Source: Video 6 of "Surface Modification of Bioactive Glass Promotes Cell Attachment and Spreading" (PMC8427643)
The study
The authors culture mouse embryonic fibroblasts (MEFs) on silicate-based (S53P4) and phosphate-based (Sr50, containing strontium) bioactive glasses, either untreated, washed in basic buffer and silanized (WBS), or WBS and then coated with fibronectin (WBS-Fn). They compare cell adhesion, shape, movement and division, with borosilicate coverslips as controls.

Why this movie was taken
It is one of six time-lapse movies, one per glass and treatment. The label in the frames reads Sr50-WBS-Fn: phosphate glass, mechanically polished, base-washed, silanized with APTES, then incubated with 10 µg/mL human plasma fibronectin for 1 h. The cells were allowed to attach for 2 h before filming. A single greyscale panel; no fluorescent marker is described for the time-lapse. EVOS FL Auto microscope, 20× objective, 12 h of imaging in total, 35 frames; the frame interval is not stated and no clock is printed. Scale bar 50 µm.

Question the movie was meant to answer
How do fibroblasts on this treated, fibronectin-coated glass behave over 12 h in attachment, shape, movement and division?

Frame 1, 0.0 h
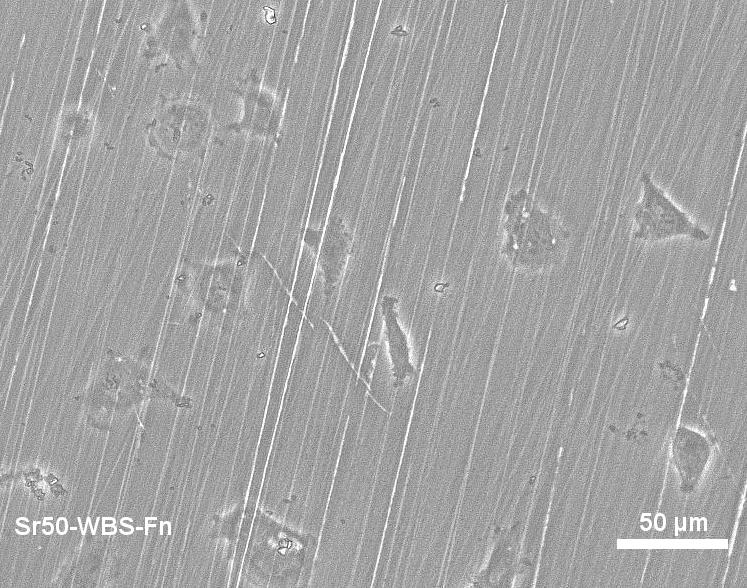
Mouse embryonic fibroblasts are sitting on a phosphate glass that normally dissolves slowly, releasing ions; on untreated metaphosphate glass early cell attachment was poor in earlier work (PMC8441970). Here the base wash and aminosilane layer should help hold plasma fibronectin on the glass. In other fibroblast work, integrins such as α5β1 bind fibronectin's RGD site, cluster, and couple through talin and vinculin to actin. Arp2/3-driven polymerization then pushes lamellipodia outward while myosin II pulls on the adhesions, and turnover of those adhesions lets the cell crawl. The film tests whether this coating supports that cycle, and division, for 12 h.

After the 2 h attachment period, the dozen or so cells are already anchored and mostly spread, many so thin that they barely stand out from the glass and the polishing grooves show through them. They are at different stages: one upper-left cell is a broad disc, as expected of spreading in all directions before polarity is set, whereas a triangular cell on the right has drawn-out corners and a concave edge, suggesting tension between adhesion sites. A slim spindle near the centre and a teardrop cell at lower right have brighter phase halos, so are probably thicker and less spread. The exception is a small round, granular body about 13 µm across to the left of the disc, probably a cell that has attached but not spread. The cells share no clear alignment with the grooves, and no full-sized cell is evidently rounded for mitosis. Movement cannot be judged yet.

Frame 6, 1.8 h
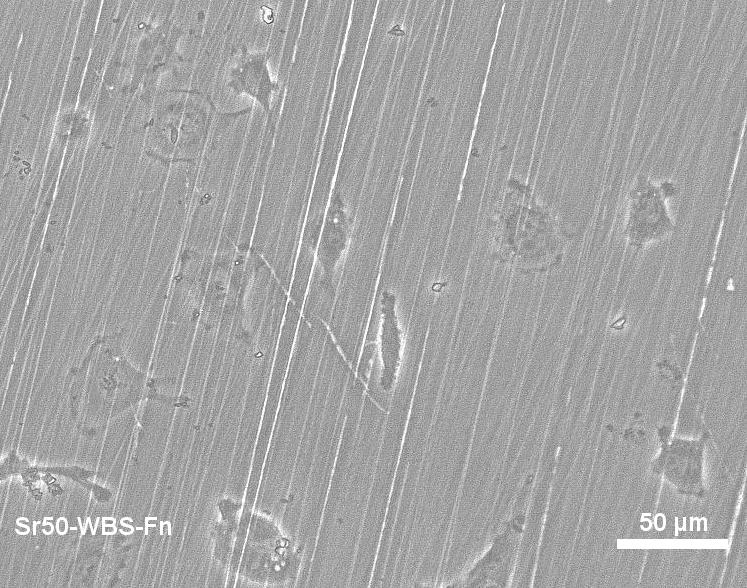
The fibroblasts keep their hold on the glass while continually remodelling it: some are still spreading, others are pulling in and re-extending. The disc-shaped cell stays put but pushes out a broader, thinner rim, and the two cells below it at left also flatten until they nearly vanish against the glass, as expected if actin-driven lamellipodia are still finding fibronectin to bind.

The triangular cell shortens, re-extends long corners by 0.7 h, then draws in again to a compact form with little net travel. This suggests myosin-driven retraction as adhesions release, without a stable front and rear. The teardrop cell likewise loses its tail and becomes four-cornered. The disc's upper-right neighbour does move, contracting by 0.7 h and ending roughly 15 µm from its start, while a lower-left cell sends a long process across the glass from 0.7 h onward.

No cell visibly divides or detaches, so adhesion is firm yet reversible. Shape is changing faster than position.

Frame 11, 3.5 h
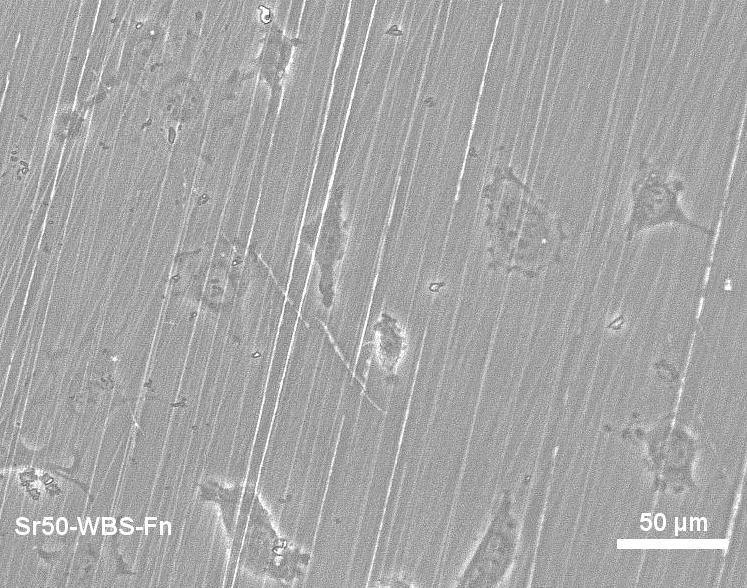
The fibroblasts are starting to polarize, but each on its own schedule, as adhesions are built at some edges and given up at others. The slim spindle near the centre holds its length of about 41 µm until about 2.5 h. By 2.8 h its upper end has let go and snapped back roughly 22 µm, while the lower end has pushed about 10 µm further on. The cell is left short (about 28 µm) and its body has jumped roughly 16 µm along the grooves, as expected when myosin tension breaks one end's adhesions; by 3.5 h it has slid most of the way back. Rounding before mitosis is possible, but the ragged outline and the lack of any cleavage argue against calling it.

Its neighbour lengthens along the grooves, perhaps by contact guidance. The cell beside the label changes from a broad oval into a drawn-out form with a long arm and taut, concave sides.

The upper-left disc, which had stayed put, begins to travel: its nucleus shifts about 10 µm along the grooves toward the cell above, while debris that lay under it stays behind. The triangular cell extends one corner by 2.1 h, shortens it, then extends it again, so this looks like probing. The disc's upper-right neighbour reaches toward lower left until 3.2 h, then withdraws that arm and shifts the other way, suggesting its front is still unstable. No division or detachment is visible.

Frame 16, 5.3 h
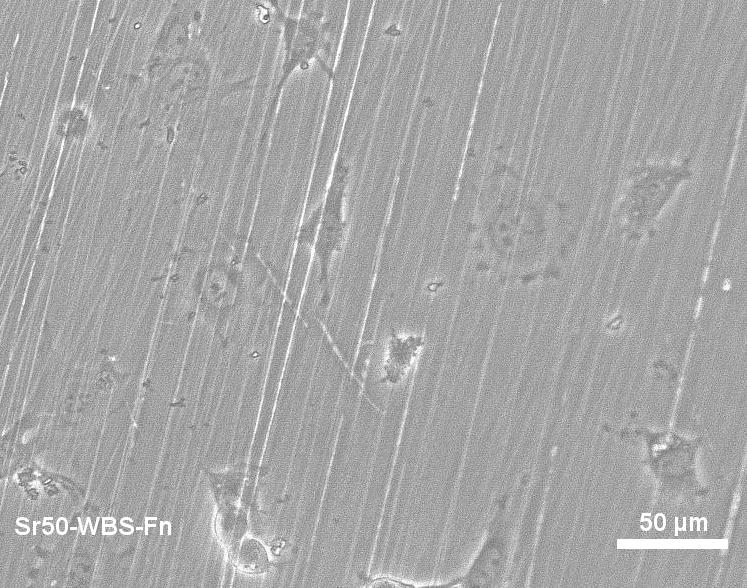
The fibroblasts are turning probing into directed shape change, though only some travel. The disc's upper-right neighbour shifts its body about 15 µm from its 3.5 h position, up and along the grooves. By 5.3 h it has a broad body and two long tails, as expected when some adhesions release later than new ones form. The upper-left disc also keeps gliding the same way, its nucleus advancing about 10 µm more until it lies against the cell above, so even a very thin, spread cell can translocate here. That upper cell sends a thin process to the small round body by 4.2-4.9 h; the body is pulled briefly into a taut triangle, then resumes its round form as the process withdraws. It is therefore a soft, loosely held object, probably an unspread cell.

The triangular cell abruptly loses its long corner between 3.9 and 4.2 h, then extends on the opposite side by 4.6 h and keeps that wedge shape, so it has probably reset its polarity. The large oval cell to its left instead relaxes into a wider, very thin disc, suggesting protrusion in all directions.

The compact central cell stays haloed but ragged and uncleaved, which further weakens mitotic rounding. The long cell beside the label draws in from 4.6 h, and by 5.3 h shows a bright rounded lobe joined by a narrow waist. That could be early division, strong contraction or a second cell; the next frames should decide.

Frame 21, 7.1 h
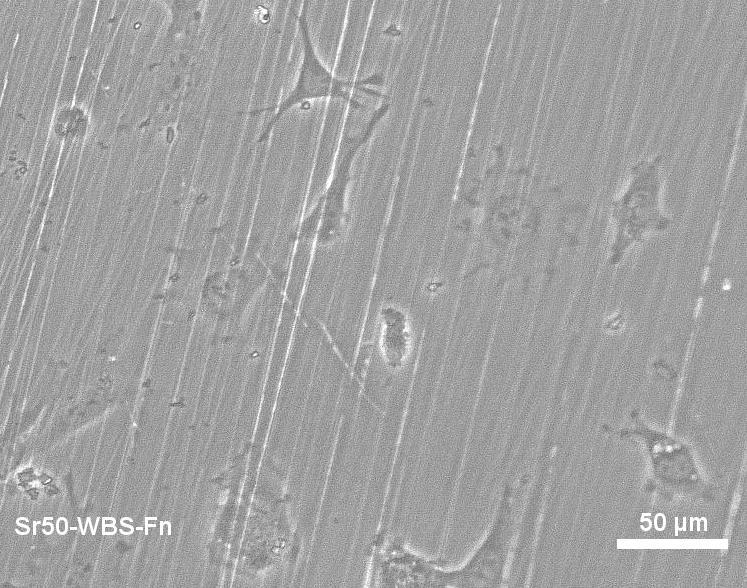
The fibroblasts pass from contraction back to spreading, and their ends move more than their bodies do. The cell beside the label answers the earlier question: its rounded lobe is still raised at 5.6 h but flat by 6.0 h, and by 7.1 h it is one broad, very thin cell with no separate daughters. The lobe was therefore most likely a strong contraction, with adhesion good enough for rapid respreading.

The long cell near the centre pushes its upper end out by 6.7 h, reaching roughly 80 µm, then loses its lower tail by 7.1 h while the upper end gains a little more. Protrusion comes first and rear release second, as in a crawling step, but the nucleus stays nearly in place, so the step is not completed.

Its upper neighbour turns back after 6.0 h, moves its body about 20 µm down, and becomes star-shaped with branched arms and taut concave edges. The upper-left thin cell stops gliding at about 5.6 h. The large disc beside the triangular cell stays put but develops radial spikes, probably filopodia or edges held at discrete adhesions. The compact cell lengthens slightly, with changing knobs at its ends, but does not cleave.

At the bottom edge a granular, haloed cell pushes into view by 6.4 h beside a thinner cell that has its own visible nucleus and a process along the grooves. They are two separate neighbours.

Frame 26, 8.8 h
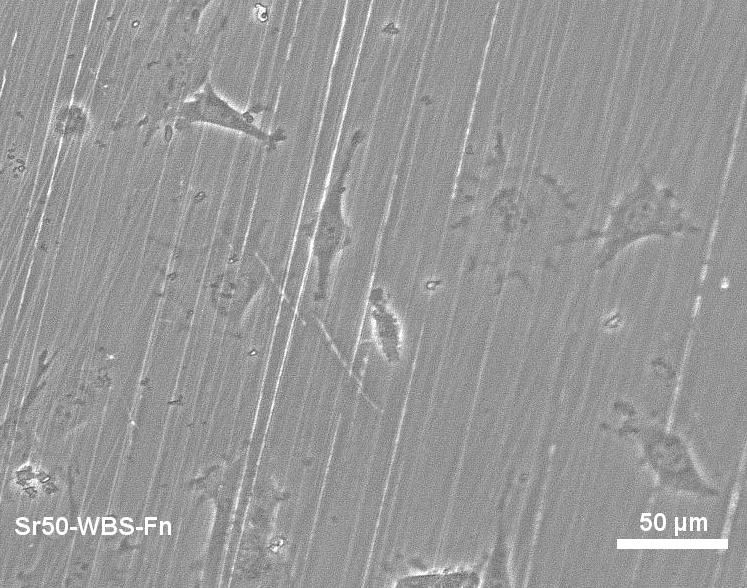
The fibroblasts' movement is being set by which adhesions fail first. The star-shaped cell keeps opposing arms until 8.1 h while its body edges left, then loses the upward arm, bar a short stub, and the long right-hand arm by 8.5 h. Its body jumps roughly 17 µm between those two frames, of about 45 µm in all, ending as a wedge against the upper-left thin cell. Myosin tension stored between the arms was probably released as the trailing adhesions broke.

The long central cell draws its upper end back by 7.8 h, to about 50 µm, then both ends re-extend along the grooves to about 75 µm. It is therefore reversing rather than persisting, perhaps guided by the grooves. The compact cell also re-extends at both ends and by 8.1 h is a ragged spindle of about 38 µm again, close to its original length, which argues against it having rounded for mitosis or died.

The triangular cell respreads and by 8.8 h sends a thin process toward the large disc's spiked edge, though contact is not clear. The teardrop cell loses the cluster of bright vesicles beside its nucleus between 7.4 and 8.5 h. At the bottom edge the granular cell draws down into a low, bright dome by 8.5 h while its thin neighbour keeps its process. No division or detachment is visible.

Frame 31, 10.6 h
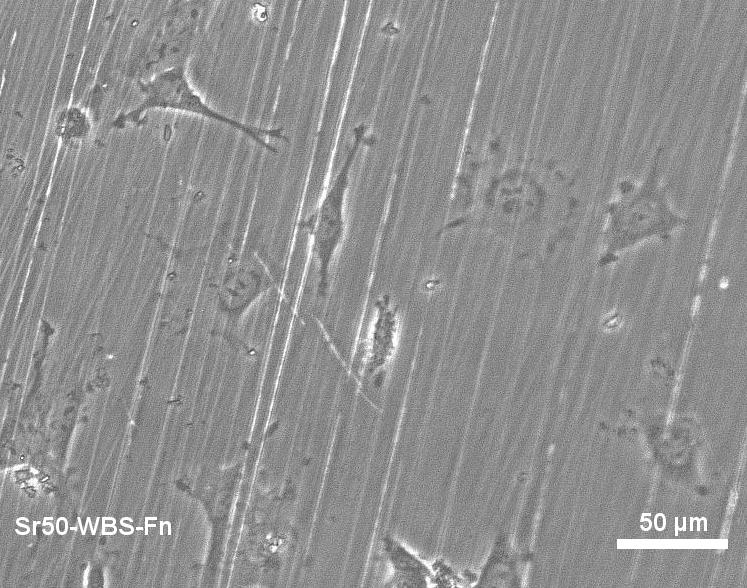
The fibroblasts are moving against adhesions that hold, so they stretch more than they travel. The wedge-shaped cell continues left: it pushes a new arm that way by 9.9 h, and its body follows by almost 20 µm along the margin of the thin cell above it. Its right tip stays put and forks, drawing the rear into a thin tail as the span grows from roughly 50 to 75 µm. Protrusion has probably outrun rear release. The thin cell's nucleus appears to shift another 10-15 µm away from the wedge, so it may be yielding to contact, although overlap makes this uncertain. The long central cell keeps both ends nearly fixed and adds only a short side process, and the central spindle stays extended at about 40 µm by 10.6 h.

The triangular cell's process reaches the disc's margin around 9.9 h, then is gone between 10.2 and 10.6 h, while the disc's facing spikes fade. Contact inhibition of locomotion could explain this, but contact is not certain and this cell has retracted similarly before.

The granular bottom-edge cell stays a low, bright dome until 9.9 h, lobed at 9.5-9.9 h, and re-extends as a wedge by 10.2 h. The second wedge beside it at 10.6 h is its thin, nucleated neighbour, present throughout with its own process, so the two are not daughters of one division. Contraction and respreading explain the dome better, although the frame cuts off its lower part.

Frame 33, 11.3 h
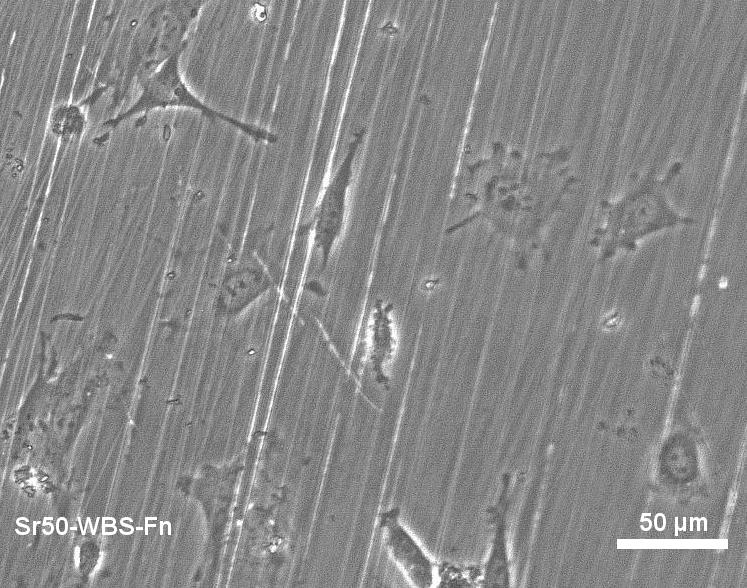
The fibroblasts let go locally while their other adhesions hold. The long central cell keeps its upper end fixed but drops its lower tail by 10.9 h, shortening from about 75 to 64 µm, probably as myosin tension overcame those adhesions. The wedge-shaped cell stops travelling: its left arm lengthens until its tip lies beside the small round body at 10.9 h, which shifts and bulges, then pulls back by 11.3 h. Its right tip holds, while its body narrows and shifts upward against its thin neighbour. Its concave edges suggest tension shared among three anchors.

The former teardrop cell loses its lower-right tail and gathers into a thicker oval, but visible nucleoli argue against mitotic rounding so far. The triangular cell re-extends several knobs toward the disc, which weakens the contact-inhibition idea. The disc's rim looks more ragged, though image contrast is also rising across the whole field.

At the bottom edge, the granular cell extends upward by about 10 µm, and its thin neighbour regrows, by roughly 23 µm at 10.9 h, the process it had let go at 10.6 h. Below the label a rounded, haloed cell, at the frame edge at 10.6 h, moves further into view. It could be a migrating cell or one rounding for mitosis, and it has not cleaved. The central spindle does not divide.

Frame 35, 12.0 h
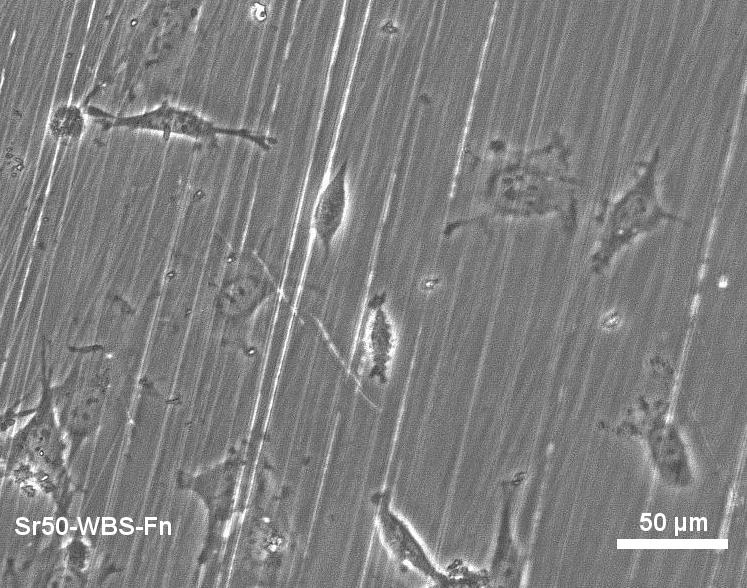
The fibroblasts end the film still anchored, reshaping as individual adhesions fail. The wedge-shaped cell loses its upper anchor by 11.6 h, so its body drops roughly 15 µm and becomes a spindle about 85 µm long between its two side arms, the left one ending beside the small round body. It lies across the grooves, so adhesion sites can override contact guidance. The long central cell now drops its upper end as well, shortening from about 64 to 44 µm by 11.6 h while its body hardly moves: contraction without travel.

The disc beside the triangular cell draws in its spiked rim, leaving a few uneven arms, perhaps an early loss of radial symmetry. The triangular cell stretches into a more bipolar form. The former teardrop cell elongates and appears to send a ruffled protrusion up and left, so its gathering was not mitotic rounding.

The central spindle ends near its starting length and never cleaves, and the bottom-edge pair are two neighbours rather than daughters. The small round body to the left has not spread, and the rounded cell below the label is still whole, so whether it is mitotic is open. At lower left, thin cells now crowd and overlap as others press in from the frame edge. Over 12 h the coating supports dynamic adhesion, but movement comes in short, reversible steps and no division can be confirmed in these frames.

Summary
Fibroblasts on this glass probably hold on through integrins bound to fibronectin, with actin pushing their edges out and myosin II pulling on the adhesions. After 2 h of attachment, most cells were already anchored and spread; one small round body, probably a cell, never spread. To about 3.5 h they mainly probed, extending and retracting corners, while the central spindle let go at one end, jumped about 16 µm along the grooves and became compact. The thin disc at upper left glided about 24 µm along the grooves between 1.8 and 5.6 h. From 5 to 7 h the cell beside the label contracted and then respread, and the large oval cell beside the triangular one flattened into a thin, spiky disc. The star-shaped cell at top lost two arms between 8.1 and 8.5 h, and its body jumped about 17 µm. It then crept left until 10.6 h, lost its upper anchor by 11.6 h and ended as an 85 µm spindle. The long central cell repeatedly extended, then let go at both ends and shortened to about 44 µm. Adhesions thus held and failed one at a time, so cells reshaped more than they travelled.

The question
The movie answers it partly. Attachment and shape are the clearest: tracked cells stay anchored, with no detachment seen, and they shift among discs, wedges, stars and spindles (compare 0.0, 3.5, 7.1 and 12.0 h). Movement is partly answered: the upper-left thin cell glides and stops, the star-shaped cell travels and turns (3.5 to 10.6 h), while the large right-hand disc, the triangular cell and the central spindle make little net progress. Division is not seen. The bottom-edge pair are two separate neighbours, visible together long before one of them contracts (8.5 to 9.9 h) and respreads. Only a rounded cell below the label, in view from 10.6 h and uncleaved at the end, remains a candidate. Frames come roughly every 20 min, so a brief division could be missed. In the study's companion movies, most cells on untreated Sr50 stay rounded or compact, while cells on Sr50-WBS without fibronectin also spread. Washing and silanization may therefore account for much of the spreading, and with one field each the added effect of fibronectin cannot be judged.

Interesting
1. The star-shaped cell's body jumps when arms release (8.1 to 8.5 h), and the central spindle does the same at 2.5 to 2.8 h. Stored myosin tension may drive travel as much as protrusion does; fibroblasts are known for abrupt, irregular retraction of a narrow rear (PMC10881163). I am moderately confident. Faster imaging of labelled paxillin, laser cutting of single arms and blebbistatin would test this.

2. The long central cell and the gliding thin cell follow the polishing grooves, yet the star-shaped cell ends across them. Grooves may guide cells only when adhesions elsewhere do not dominate. Confidence is low with so few cells. Orientation and track angles could be compared on smooth and grooved glass with the same coating.

3. The central spindle shortens from about 41 to under 30 µm at 2.8 h, shuttles back and forth along the grooves, and is about 40 µm long again from 8.1 h, yet stays narrow, ragged and haloed while neighbours spread. It could sit on a poorly coated or ion-releasing patch, be stressed, or be unusually contractile. The recovery of length argues against dying; the cause is a guess. Labelled fibronectin maps, a viability dye and ROCK inhibition could separate these.

